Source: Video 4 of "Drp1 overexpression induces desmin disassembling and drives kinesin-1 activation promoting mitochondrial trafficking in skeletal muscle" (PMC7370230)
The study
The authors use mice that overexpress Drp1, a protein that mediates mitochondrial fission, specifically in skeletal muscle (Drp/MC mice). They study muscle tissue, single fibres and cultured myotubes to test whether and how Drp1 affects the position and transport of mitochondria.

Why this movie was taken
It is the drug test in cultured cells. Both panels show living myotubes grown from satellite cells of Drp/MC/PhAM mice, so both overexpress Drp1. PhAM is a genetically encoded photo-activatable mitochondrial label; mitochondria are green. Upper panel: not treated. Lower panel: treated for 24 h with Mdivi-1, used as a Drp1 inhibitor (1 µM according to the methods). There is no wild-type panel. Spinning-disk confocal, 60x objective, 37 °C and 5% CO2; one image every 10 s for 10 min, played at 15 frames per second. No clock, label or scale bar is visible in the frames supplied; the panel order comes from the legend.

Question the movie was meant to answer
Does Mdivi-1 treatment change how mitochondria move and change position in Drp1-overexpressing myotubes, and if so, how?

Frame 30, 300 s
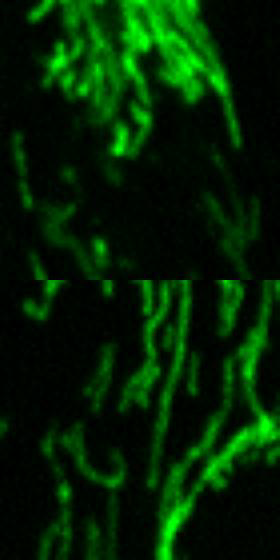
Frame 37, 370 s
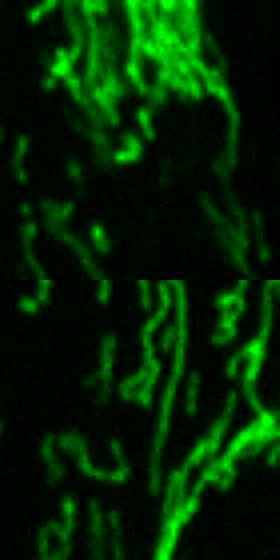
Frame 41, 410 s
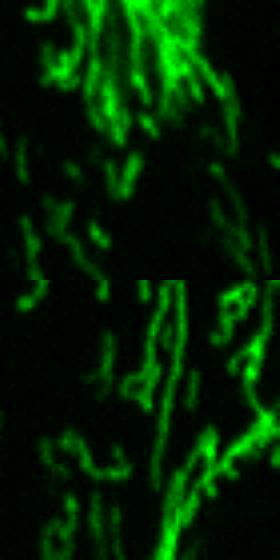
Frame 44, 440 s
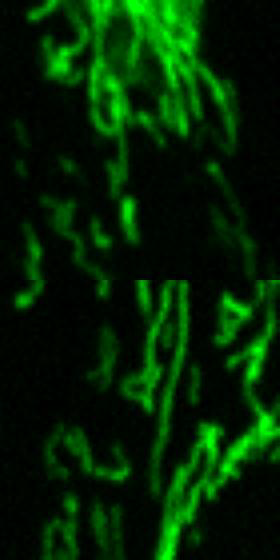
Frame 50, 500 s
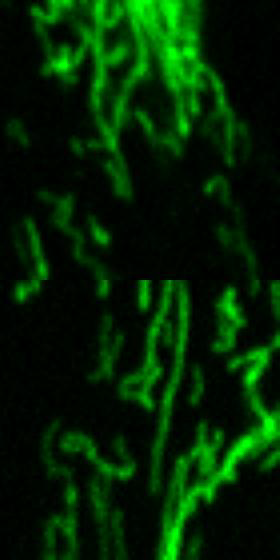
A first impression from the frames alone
A mitochondrion seems to tow a dim piece out of the bundle and drop it, and the bundle then extends to reach it. Frames: at 380 s the rod's far end touches a faint tubule from the bundle. At 390-410 s rod and dim arm lie clear of the bundle as a V whose vertex points away from it. At 430 s the rod has run on and the dim arm stays behind; by 440-460 s a bundle tubule lies alongside or joined to it. Inference: the pulling point may sit at the shared vertex, so one motile mitochondrion hauls another as a tethered passenger, and the deposited piece becomes a landing point for the next tubule. This would be a relay way to extend the bundle outward. Two tubules using the same microtubule independently could look the same.

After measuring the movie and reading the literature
A mitochondrion may briefly carry a neighbour
Once in one muscle cell with too much Drp1, a bright and a dim mitochondrion sat together as a V for about 30 s, then the bright one ran off and left the dim one next to a tubule growing from the main bundle; whether one pulled the other was not tested, and nothing shows that the left piece guided the tubule.

Tests first. The tow claim needs proof of a tether or force, the arm's origin, and depth: none can be obtained from one colour at 10 s. The relay claim needs many deposits: there is one, and the timing speaks against it.

Mitochondria in this untreated, Drp1-overexpressing myotube leave and rejoin a dense bundle. The first reader saw one pull out a dim piece, drop it, and so prepare a stop for the next tubule. The visible core is real, once, in one cell. For frames 40-42 a bright rod and a dim arm form a V pointing away from the bundle. Between 42 and 43 the rod moves 27 pixels, about 1.6 µm, and the arm -1. The arm stays, and a bundle tubule comes to lie over or beside it. Drift, saturation and repeated frames do not explain this.

Joint travel has some support. With the rod masked, both arm ends shift outward by 7-9 pixels at 39->40, as the rod shifts 8-10, and both then stop. But this is one step of about half a micrometre. The step before it cannot be measured cleanly: the masked lower end moves with the rod's tip, while patch matching did not show it. The arm's birth in the bundle is not seen; it sharpens in one frame from a haze present since about 290-300 s, so a focus change remains possible.

The same rod gives an internal comparison. In 5 contacts, judged by eye, only this one left a piece farther out. In frames 1-4 rod and companion moved in opposite directions, and after the V of frame 25 came apart, rod and partner still moved the same way without visible joining. Common motion need not mean a tether.

The relay idea is weaker. The bundle tip was already at about y 140-150 before the drop, then overshot the piece to y 221 and withdrew to 185-190. Its pause at y 195-200 cannot be separated from the arm itself. Whether tubule and arm joined is unresolved in most frames.

Neither of two other movies showed the sequence. The paper's figures and all five supplementary figures show displacement, velocity or static shape, not this event. The ordinary pieces are known: extending and retracting tubules, joining and separating, hitchhiking on ER. What would be new is a mitochondrion as carrier. I hold brief contact on shared tracks as likelier. The tracks are inferred; 1 s imaging in depth with photoconversion of the arm would decide.

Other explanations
1) Tethered carry of the arm by the rod, about 20%. For: the common step and common stop; the arm halts when the rod leaves. Against: one clean step of about 0.5 µm; 4 of 5 contacts of this rod left no piece farther out; force and tether untested.
2) Dim tubule coming into focus, or retracting from the bundle, with no carry, about 15%. For: haze from frame 29, brightness doubles in one frame. Against: both arm ends shift outward at 39->40.
3) One bent mitochondrion dividing at the vertex, about 5%. For: a shared vertex. Against: rod signal after separation 72,000-86,000, not below 57,000-76,500 in most of frames 12-24; weak, because of overlap and a brightness rise of about 25%.
4) Relay, dropped piece as landing point: under 5%. One deposit only, so no frequency test is possible. The tubule advanced before the drop, overshot to y 221 at frame 51 and withdrew to 185-190 by frames 54-60. For it: the tip did pause near the arm's far end, y 195-200, in frames 44-50, but the arm itself sits in that measurement.
5) Whole-cell flow or stage shift: excluded.

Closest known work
Nearest: PMC7478960 (opened, passages), KIF5B-driven dynamic tubulation: tubules rapidly extend and retract and their fusion rebuilds the peripheral network. Same: extension, overshoot and retraction of the bundle tubule. Differs: other cells, motor evidence, no dropped piece.
PMC3359327 (opened, passages): fusion followed by fission ('kiss and run') in HeLa/MEF. Same: joining then separation. Differs: fusion untestable here.
PMC11318672 (opened, passages): mitochondria hitchhike on ER tubules via REEP5-MFN1/2. Same: passenger transport. Differs: the carrier is ER, unlabelled here and a possible hidden carrier.
Left as new, if real: a mitochondrion as the carrier of another. My searches (titles and abstracts of open papers) found no paper on it, which is not proof of absence.

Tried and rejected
My earlier statement that tubule and arm are two parallel lines at frame 48 is withdrawn: the dip between them is under 10%. Patch matching at 38->39 is contaminated by overlap. Bundle-tip values in frames 30-38 and 43-50 are unreliable because rod or arm joins the component. As a control for extension without a deposit, the right-edge tubule reaches y 181-185 (frames 36-37, 52-53), short of 195-221, and it approaches another tubule, so it is not a clean control and I do not use it. Landing frequency against random sites could not be run with one deposit.

